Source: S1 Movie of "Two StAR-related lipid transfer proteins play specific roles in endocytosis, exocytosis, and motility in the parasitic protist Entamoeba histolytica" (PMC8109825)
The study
The authors examine two START-domain lipid transfer proteins, EhLTP1 and EhLTP3, in trophozoites of Entamoeba histolytica, the amoeba that causes human amoebiasis. They silence or overexpress each gene, test uptake, secretion and migration, and film GFP-tagged versions in living cells.

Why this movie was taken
It is the basic description of EhLTP1 in resting conditions, without mammalian prey cells or fluid-phase dye. The trophozoites carry a plasmid that overexpresses EhLTP1 with GFP at its amino terminus. Green is GFP-EhLTP1, the only marker; there is no membrane, nuclear or vacuole marker. It is a single panel, 512 by 512 pixels. According to the general methods, live cells were kept at 35°C under a coverslip on a Zeiss LSM780 with a 63x oil objective. The frame interval, total duration and scale are not stated for this movie, and no clock or scale bar is seen in the frames supplied.

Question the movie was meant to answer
Where in the living trophozoite is GFP-EhLTP1 found, and does its distribution change, or stay the same, as the cell moves and changes shape?

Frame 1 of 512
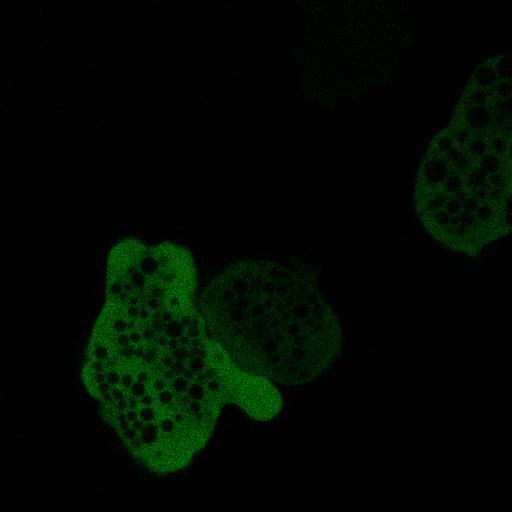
Entamoeba histolytica trophozoites are motile, phagocytic amoebae whose cytoplasm is packed with endosomes, phagosomes and lysosomes. In other work, they crawl by pushing out blebs and pseudopods, driven by actomyosin contraction and cytoplasmic pressure. START-domain proteins typically hold a lipid in a hydrophobic pocket and ferry it through the cytosol between membranes, so EhLTP1 could be soluble, docked on membranes, or exchanging between the two. The movie asks which pool GFP-EhLTP1 occupies, and whether shape change redistributes it.

At the start, GFP-EhLTP1 fills the cytosol and is excluded from many round compartments, most of them probably vacuoles; a nucleus could be among them but cannot be identified without a marker. Neither these compartments nor the cell edge carries a distinct bright rim, so any membrane-bound fraction is small or hidden by the overexpressed soluble pool. The brightest trophozoite has several broad lobes, including one pressed along its rounder neighbour. The lobes look brighter and smoother largely where they lack vacuoles, which fits cytosol filling the space rather than recruitment to a leading edge. Trophozoites differ greatly in signal, probably because plasmid copy number varies, although the faintest may also lie partly out of focus. One frame cannot show which lobes are advancing.

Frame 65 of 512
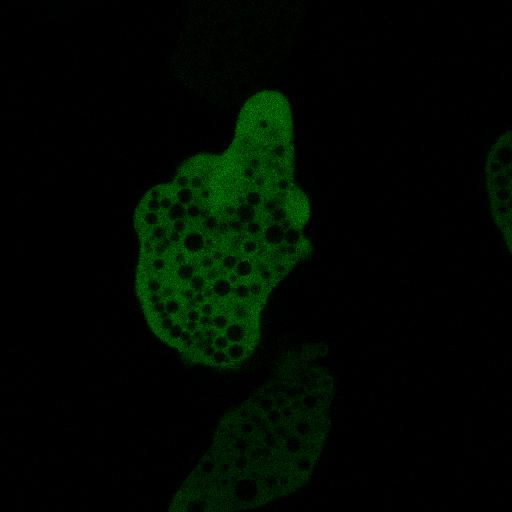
The brightest trophozoite has crawled away from its neighbour by repeatedly extending and withdrawing blunt lobes. While the lobe along the neighbour shrank, a first pseudopod lengthened at the opposite end and took in vacuoles, but it soon collapsed to a small wrinkled tip. The cell became compact, then pushed out a rounded, vacuole-free lobe close to the withdrawn one. Several lobes coexisted there before one pseudopod came to dominate. The body and its vacuoles moved the same way, with vacuoles now in the pseudopod's base and one small one nearer its tip. This fits pressure-driven blebbing: clear cytosol enters first, and granular cytoplasm follows, although the first attempt shows that this inflow does not guarantee a lasting front.

GFP-EhLTP1 fills each lobe evenly, without a bright membrane rim, as expected of a freely mobile soluble pool. The lobes' extra brightness probably reflects missing organelles, including ones too small to resolve, though modest enrichment cannot be excluded without a volume marker. The dimmer neighbour also elongated and moved off in the opposite direction, keeping the same diffuse, vacuole-excluding pattern.

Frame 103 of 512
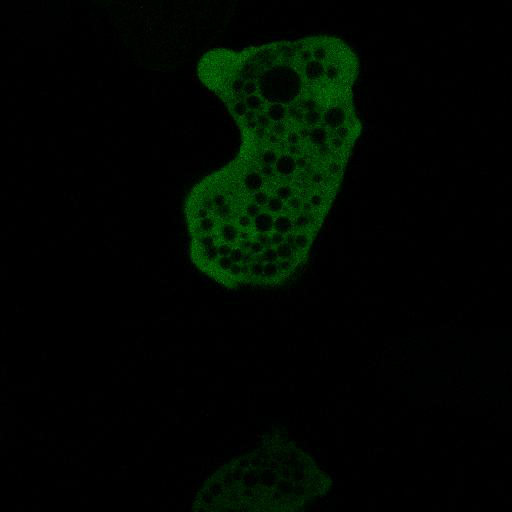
The brightest trophozoite keeps crawling the same way by replacing one pseudopod with another. The pseudopod that had led is joined by a side lobe, then shrinks to a creased edge as a clear bleb swells between the two and shoots out as the new leader, with large vacuoles following into its base; the side lobe is gradually absorbed. A further clear lobe opens on the opposite side of this leader and quickly fills with vacuoles. It swells toward its rival until the cleft between them narrows and vanishes, leaving one broad front; another clear bleb then bulges from its side. The vacuole-packed rear follows, probably pushed by actomyosin contraction.

A much larger round compartment now sits near the front. A blurred dark area behind the front shortly before suggests that it moved forward into focus, but vacuole fusion, fluid trapped by the closing cleft, or the nucleus cannot be ruled out.

GFP-EhLTP1 remains diffuse, with no bright rim on the large compartment or on new, filled or retracting lobes. Lobe brightness fades as vacuoles enter, supporting passive filling over stable recruitment to the front.

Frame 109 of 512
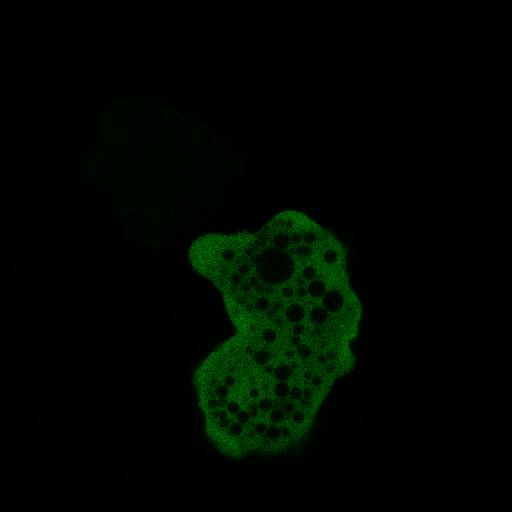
The bright trophozoite keeps reshaping its front by blebbing, but it has not travelled far: its jump across the field, shared by the faint cell ahead, is mostly a recentring of the view, and the briefly stretched vacuoles regain their round shapes at once, as expected of scanning during that shift rather than of cytoplasmic strain.

The side lobe stays out, and a small vacuole now sits in its base, so organelles have begun to follow the clear cytosol. In the last two frames a new blunt lobe swells from the front, with vacuoles close behind it, probably where pressure pushed membrane off a locally weakened cortex. The rear keeps its form and its packed vacuoles.

The large compartment persists near the front, which argues against a still-open cleft but does not separate a vacuole from the nucleus. GFP-EhLTP1 enters the new lobe without forming a rim on the plasma membrane or on any compartment, so this rapid shape change again leaves its diffuse cytosolic pattern intact.

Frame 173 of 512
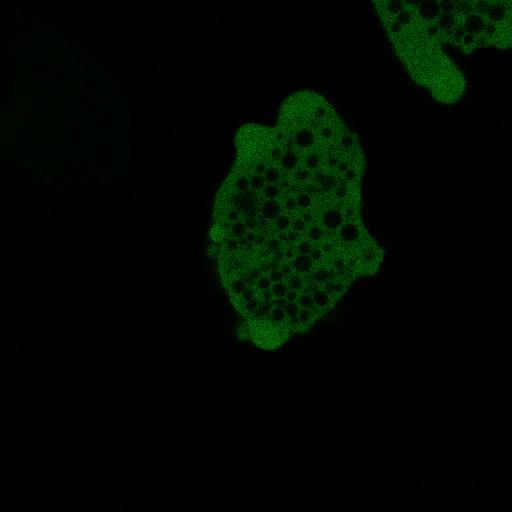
The bright trophozoite advances with repeated cycles of compaction and pseudopod extension. It withdraws its earlier lobes into a compact body, then sends out two finger-like pseudopods, one already full of vacuoles and the other mostly clear. These give way to broader lobes, including one on the flank that shrinks to a creased stub as the body becomes oval. Clear lobes now bulge at the front, and another bulges at the rear, with small ones on the flank. Contractile pressure has probably found weak cortex there too.

GFP-EhLTP1 is as bright in the rear lobe as in front ones, which argues against selective leading-edge recruitment. A second bright trophozoite entering the field repeats the pattern: its extending pseudopod fills evenly, without a membrane rim, and its vacuoles exclude the protein.

The large compartment blurs, disappears, returns sharply and blurs again, supporting movement through the focal plane. It is therefore probably a lasting organelle, nucleus or large vacuole, rather than trapped fluid.

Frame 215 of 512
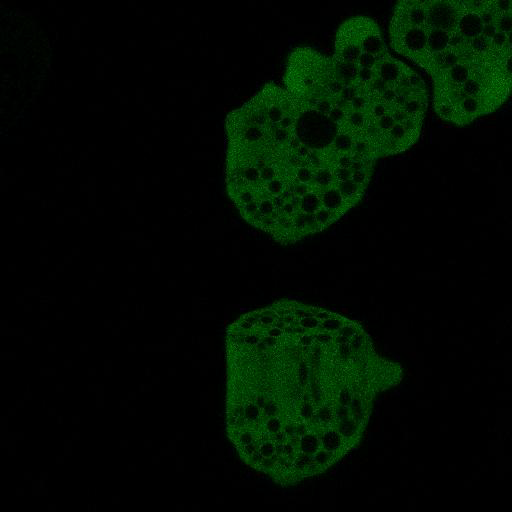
The bright trophozoite settles its front-rear contest by withdrawing the rear lobe, which first enlarges and then shrinks to a creased stub and finally a blunt tail, probably as the contractile cortex reseals there. At the front, clear lobes keep replacing each other. One pseudopod at the corner nearest the second trophozoite takes in two large vacuoles, yet it shrinks to a wrinkled stub. A fresh clear bleb then opens right beside that stub, fills with vacuoles at once and becomes the winning pseudopod, so having vacuoles inside does not save a front. Where the winner presses on the second trophozoite, no gap can be resolved along part of the contact for a few frames; a thin dark gap then reopens between the bodies. GFP-EhLTP1 does not build up along either facing edge, so close contact does not visibly recruit it.

Earlier, two neighbouring front lobes joined within one frame as smooth, organelle-free cytosol filled the cleft between them, probably as a new bleb from the cleft floor. The resulting bright strip is only slightly brighter than the clear lobes and fades without leaving a rim. The large compartment returns to sharp focus, as dark as the vacuoles and still rimless, its identity unresolved.

The "second body" below is not a daughter cell: it repeats the rear's vacuole pattern, first squashed and inverted, then upright, because the view shifted during the scan.

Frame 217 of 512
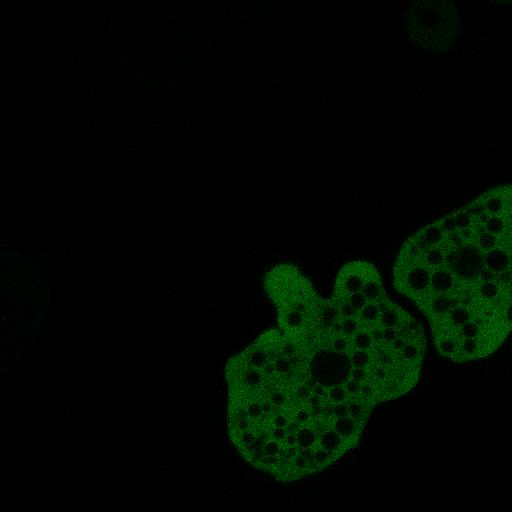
The bright trophozoite now divides its front into two lobes at different stages. The clear lobe farther from the neighbour lengthens into a blunt finger with a narrower base, while the other stops advancing and draws back slightly as vacuoles crowd toward its tip. By the last frame a distinct vacuole also sits in the finger's base, so organelles again follow clear cytosol. Pressure is probably being relieved through the finger, where the cortex yields more easily. The large compartment shifts a little toward the neighbour, while the rear stays almost still; the whole-field displacement is recentring, and the false second body is gone.

GFP-EhLTP1 fills both lobes without a rim, and the gap between the cells stays dark. The second trophozoite also contains a large round compartment, blurrier and less dark than its sharp vacuoles. It could be a nucleus admitting some protein, or a vacuole partly out of focus with cytosolic signal overlying it.

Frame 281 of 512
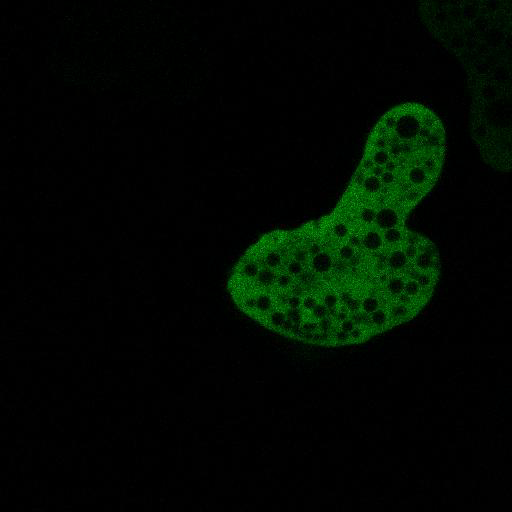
The bright trophozoite changes direction by trying and discarding several protrusions before one takes over. First the finger broadens and the large compartment flows into it, while the rival lobe shrinks, briefly meets the second trophozoite through a new tip bulge and separates with no GFP-EhLTP1 build-up. The cell then becomes compact with a creased edge and extends three lobes. The two clear ones shrink or merge into the body. On the third side, a vacuole-bearing lobe sinks back and another opens just below it, which lengthens and fills with large vacuoles but then stalls. A small clear bleb finally opens at the inner base of this stalled lobe, swells, fills with small vacuoles within a few frames and shoots out as a long, thick pseudopod, leaving the older lobe as a shoulder. Vacuole entry therefore does not mark the winner; pressure probably escapes wherever the cortex gives way, here right beside the stalled lobe.

The large compartment blurs and disappears again. The vacuole at the new tip is smaller, so it is probably a different organelle.

GFP-EhLTP1 stays diffuse and rimless from tip to rear. A brighter patch in the notch at the new pseudopod's base is vacuole-free and no broader structure remains once vacuoles move in. The whole-cell brightening by nearly half over about three frames also appears in the dim trophozoite entering the field, so it is probably an imaging change rather than new protein.

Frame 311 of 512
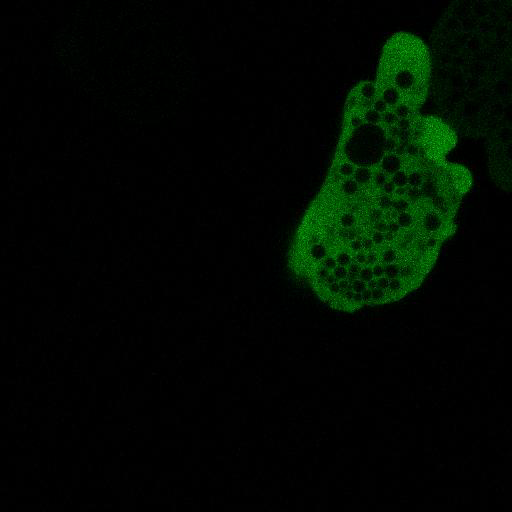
The bright trophozoite follows its thick pseudopod by drawing in the rear and widening the pseudopod's base until neck and body merge. A clear rear bulge swells and shrinks to a stub as vacuole-packed cytoplasm shifts forward, probably under rear contraction. A narrow clear pseudopod then extends from the front, but loses out to a bud beside it: the bud lengthens and takes in a vacuole while the first shrinks to a shoulder, although vacuoles had reached its base. Vacuole inflow again fails to mark the winner.

The large compartment returns as a grey disc in the rear half and is carried steadily forward by about a third of the cell's length, ending in the front half. On the way it becomes larger, sharper and as dark as the vacuoles, as expected if its widest part enters the focal plane. Its transport fits bulk forward flow of the granular cytoplasm. Its darkness favours a vacuole, but does not exclude a nucleus.

New blebs facing the dim trophozoite look bright, but so did the rear bulge far from it, so clear cytosol explains this better than contact-induced recruitment. GFP-EhLTP1 still forms no distinct membrane rim.

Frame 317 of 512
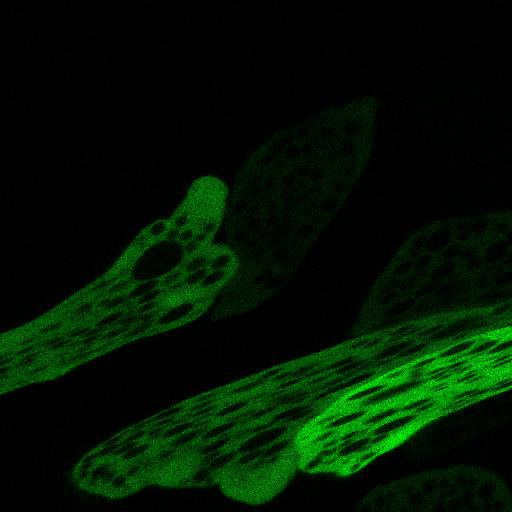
The bright trophozoite turns its two clear blebs facing the dim neighbour into a broader, granular front. One vacuole enters the larger bleb first; then several fill it, another large one moves in beside it, and the cleft between the blebs closes. The lobe nearly touches the neighbour, yet its brightness falls towards that of the body as organelles arrive, which supports clear cytosol rather than contact-induced recruitment. Meanwhile the pseudopod that had just taken the lead barely lengthens, so pressure is probably now relieved along this flank. The large compartment stays dark and rimless.

The trophozoites have not abruptly become spindle-shaped: cells and vacuoles stretch along a similar slant, after regaining their round shapes between distortions, because the view moved during scanning. The fibre-like streaks are therefore cytosol between smeared vacuoles, not filaments.

Other trophozoites come into view, including one much brighter, probably from higher plasmid copy number. Vacuoles exclude GFP-EhLTP1 at both low and high expression, with no clear membrane rim.

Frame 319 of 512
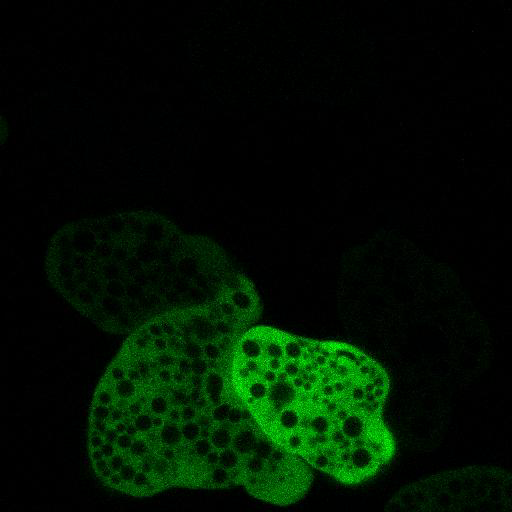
The field has moved on to another group of trophozoites, and the cell followed so far is no longer in view. These cells and their vacuoles regain broad outlines within one frame, which confirms that the spindle shapes came from scanning during movement.

The very bright trophozoite bulges at one corner: a small clear bleb broadens into a rounded lobe with a large vacuole in its base, so cytosol again precedes organelles. Its medium-bright neighbour keeps its clear bleb, while its narrow, vacuole-bearing pseudopod shifts and presses against the dim cell's lobe. The brighter haze along its border with the very bright cell is probably overlap or blur, not contact recruitment.

In the very bright cell, GFP-EhLTP1 outlines a dark crescent, perhaps a flattened or cup-shaped vacuole with cytosol in its hollow. A larger, greyer round compartment may be a nucleus or an out-of-focus vacuole. Neither has a distinct rim, so high expression does not reveal a membrane-bound pool; it might also hide one.

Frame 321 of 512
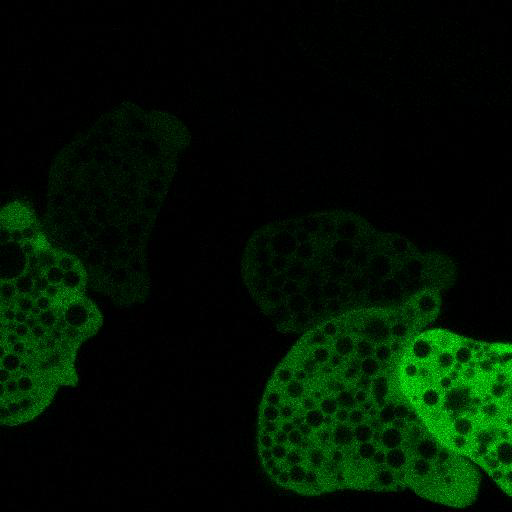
The very bright trophozoite inflates its corner lobe within one frame: a smooth cap of clear cytosol swells beyond the vacuoles, which stop along a fairly sharp inner boundary. This fits membrane lifting off the cortex, with the old cortex probably still holding organelles back. GFP-EhLTP1 fills the cap evenly, without an outer rim, so missing organelles probably explain its brightness, though some enrichment cannot be excluded. The view then moves and hides the lobe, leaving its fate unknown.

The dim trophozoite repeats the cycle at lower expression: vacuoles enter its once-clear end, and a new clear bleb emerges beyond it. Its medium-bright neighbour barely changes, keeping its clear bleb and narrow pseudopod.

A trophozoite re-entering beside a faint cell is probably the one followed earlier, given its large dark compartment. It has a clear bleb, a vacuole-bearing lobe and a creased stub, all rimless. In the very bright cell, the greyer compartment now looks irregular, making overlapping or out-of-focus vacuoles more plausible without excluding a nucleus.

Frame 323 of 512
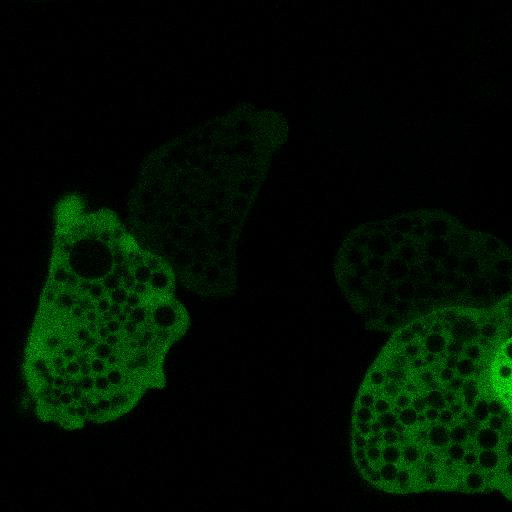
The trophozoite followed earlier shifts protrusion from one bleb to another within a frame. Its rounded clear bleb sinks to a low shoulder, while the corner beside it, just beyond the large compartment, shoots out as a narrow, vacuole-free finger. This fits pressure escaping where the cortex has probably weakened as the first bleb's cortex reseals. The vacuole-bearing flank lobe and creased stub hold their shapes, so the change is local. The opposite end has a knobbly edge with a faint tuft, perhaps a uroid, the contractile rear of these amoebae.

GFP-EhLTP1 fills the finger without a clear rim. It is also bright in a broad vacuole-free area along the flank, well inside the body, which again favours missing organelles over recruitment to blebs. The large compartment stays round, dark and rimless.

The faint neighbour keeps its clear end lobe. The medium-bright trophozoite barely changes outline, although an elongated dark compartment shrinks, probably turning or leaving focus. Recentring removes most of the very bright cell from view, so its lobe's fate remains unknown.

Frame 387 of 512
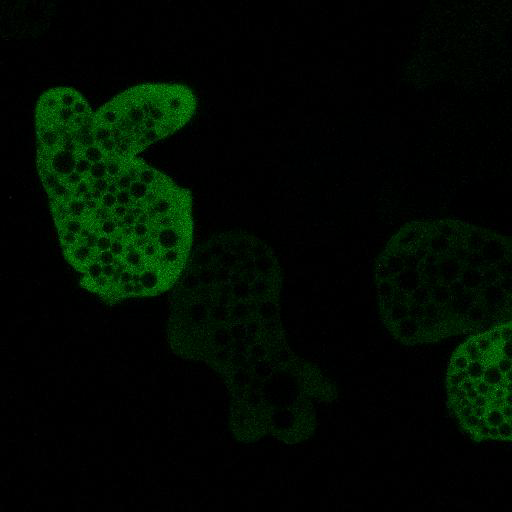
The bright trophozoite now crawls about half a body length past its faint neighbour, replacing one front with another. The narrow finger vanishes early, and a larger clear bleb beside it leads before the front broadens and granulates. A round bleb then swells at the opposite front corner. From that region come two pseudopods, both soon containing vacuoles, while the former leading corner remains as a shoulder. The knobbly rear follows as a tapered stub, supporting a contractile uroid.

The large compartment enters the narrowed front, becomes oval, then irregular, grey and lost from view. Its deformation slightly favours a fluid-filled vacuole, but loss of focus and a squeezed nucleus remain possible.

The faint neighbour reverses direction: its former clear end becomes the rear, while a pseudopod lengthens from the other end, receives a large dark compartment and splits into lobes. GFP-EhLTP1 stays diffuse in both, without a rim or build-up along their shared border, so even reversed polarity does not visibly redistribute it.

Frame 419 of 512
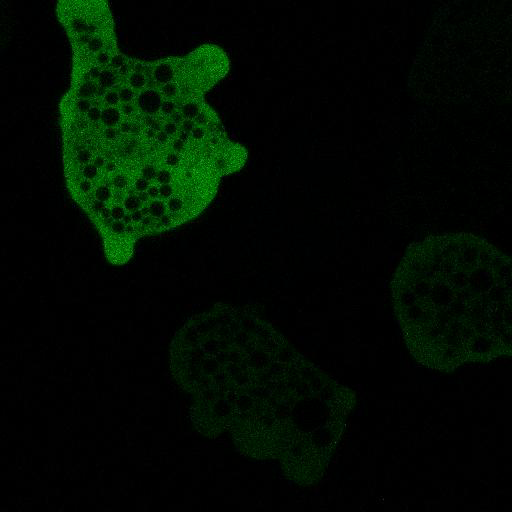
The bright trophozoite merges its two rival pseudopods into one broad front, then starts a new contest from a compact body. Clear blebs first open on and beneath one pseudopod; the upper bleb fills with vacuoles and the cleft largely closes. As the body rounds up, blebs bulge at the front corners, flank and rear, probably because raised contractile pressure escapes through several weak cortical spots. One front bleb then lengthens rapidly beyond the view and takes vacuoles into its base, while the others remain short. The tapered rear swells into a clear knob, so the uroid can also bleb.

GFP-EhLTP1 is similarly bright in the rear knob, the front blebs and a vacuole-poor flank, without a membrane rim; missing organelles explain this better than leading-edge recruitment. A large compartment sharpens from a blur near the front, probably the earlier one returning to focus.

The faint neighbour moves away, trading its pseudopod for several blunt lobes. Its signal stays diffuse as contact is lost.

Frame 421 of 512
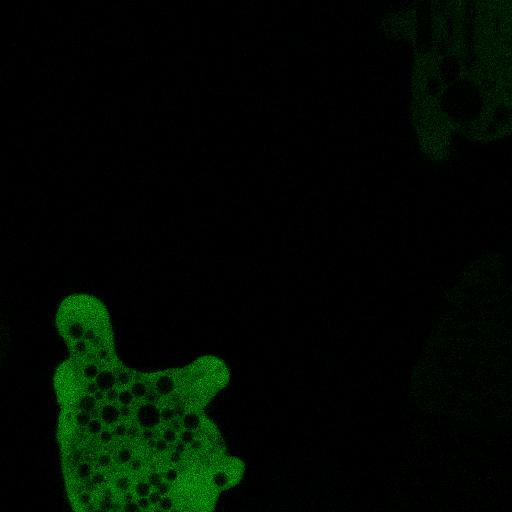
The bright trophozoite opens another weak spot in its cortex. A low shoulder beside the leading pseudopod's base swells into a rounded, vacuole-free bleb, with a notch now separating it from the pseudopod, so pressure is probably being shared between the two. On the opposite flank, a vacuole that was faint at the base of a short bleb becomes dark and distinct, entering the bleb or coming into focus there. The other front bleb barely changes. The leading pseudopod's rounded tip is now in view: clear cytosol caps it, and vacuoles fill its neck.

GFP-EhLTP1 fills the new bleb and the pseudopod tip evenly, without a membrane rim, and the large dark compartment stays rimless.

The large displacement is recentring, and the faint neighbour's brief mirrored shape was scanning during that shift, not division. A dim trophozoite coming into view also excludes the protein from a large compartment; its streaked vacuoles are scan smear. The bright cell's rear is now hidden, so its knob's fate is unknown.

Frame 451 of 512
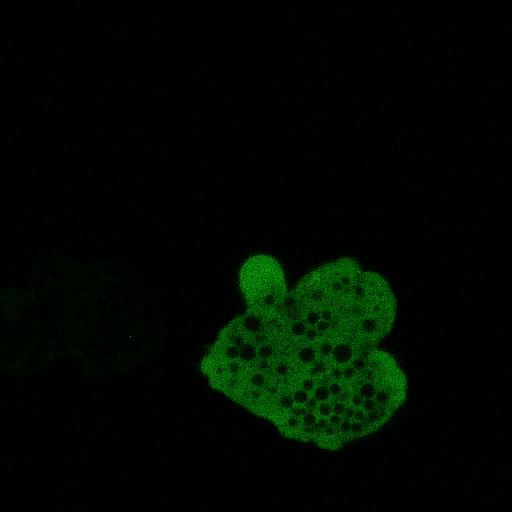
The bright trophozoite abandons its leading pseudopod and turns its front away from the faint neighbour now in view. The new bleb beside the pseudopod's base balloons, fills abruptly with vacuoles and closes the cleft, so that bleb and pseudopod become one two-lobed, granular front. Both lobes then shrink, confirming that organelle inflow does not secure a front. Another clear side bleb swells beneath them and then collapses to a creased stub, while a rounded bleb on the opposite side takes in vacuoles and broadens into a two-lobed front. The body becomes compact and barely travels, then opens another clear, narrow-necked bleb on its flank, probably as contractile pressure finds a new weak cortical spot. The clear knob back in view at the rear shrinks to a crinkled edge, consistent with cortical repair and contraction.

GFP-EhLTP1 fills growing and retracting blebs without a membrane rim. Beside the sharp large compartment, a greyer, irregular one appears briefly, so my earlier tracking may have joined two organelles, one perhaps the nucleus.

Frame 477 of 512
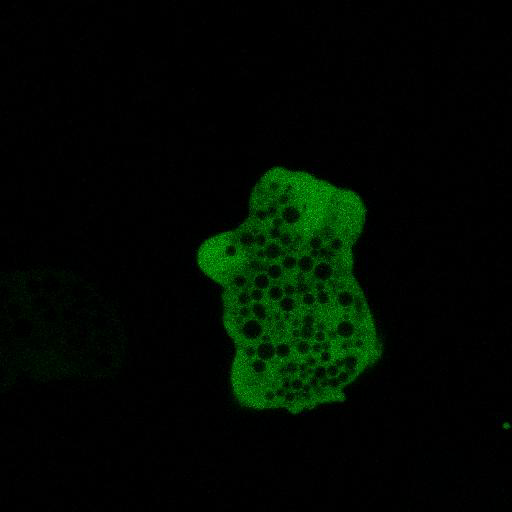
The bright trophozoite turns again, abandoning the two-lobed front it had just built and elongating toward the side where the narrow-necked bleb had opened. That bleb first lengthens and takes in a vacuole while the two lobes merge into the body, but it soon loses its lead to fresh clear blebs. One shoots out as a vacuole-free finger; its neighbour sinks, then swells again beside it. Vacuoles fill this neighbour, and the open cleft between the two disappears within one frame, leaving one broad front. On the flank, an older bleb shrinks to a knob. Two small clear blebs then open between this knob and the front, and in the next frame a single large bleb stands there, soon with a vacuole inside. The new outlet therefore forms beside the retracted one rather than from it, perhaps because the cortex was still weak there. The rear moves forward with a jagged edge, as expected of contraction.

GFP-EhLTP1 fills the finger and flank bleb evenly, without a membrane rim. The bright strip where the front lobes joined is broader than a membrane and no brighter than the clear finger, so clear cytosol has probably bulged into the cleft. Several similar-sized dark compartments now make the large one impossible to follow reliably. The faint neighbour draws away without redistributing its signal.

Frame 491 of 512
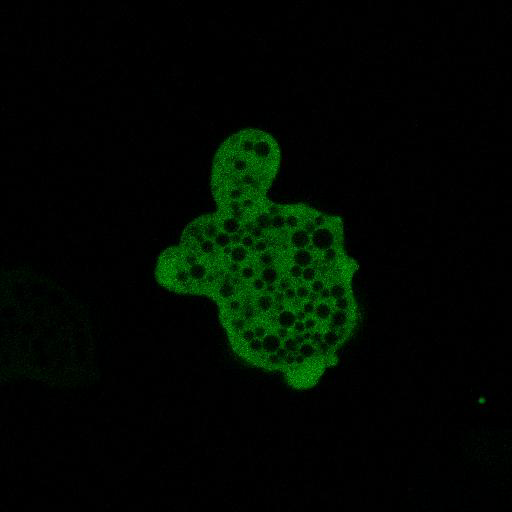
The bright trophozoite again replaces its front. The flank bleb lengthens, takes in vacuoles and broadens into a granular arm, while the two-lobed front rounds up, fills with vacuoles and flattens to an angular edge. A small clear bleb then opens between arm and old front and shoots out as a narrow-necked pseudopod, with vacuoles soon nearly at its tip. Organelles follow unusually closely here, probably because little cortex remains at the neck to hold them back. Meanwhile the clear rear corner contracts, and a fresh vacuole-free bleb swells from the rear edge, so rising pressure probably escapes at both ends.

GFP-EhLTP1 is no brighter in the fast-advancing, vacuole-filled pseudopod than in the body, yet brighter in the clear rear bleb. This is strong support for passive cytosolic filling over leading-edge recruitment. The bright strip at the old front disappears as vacuoles spread through it, favouring clear cytosol over a membrane structure. No rim appears on the plasma membrane or vacuoles.

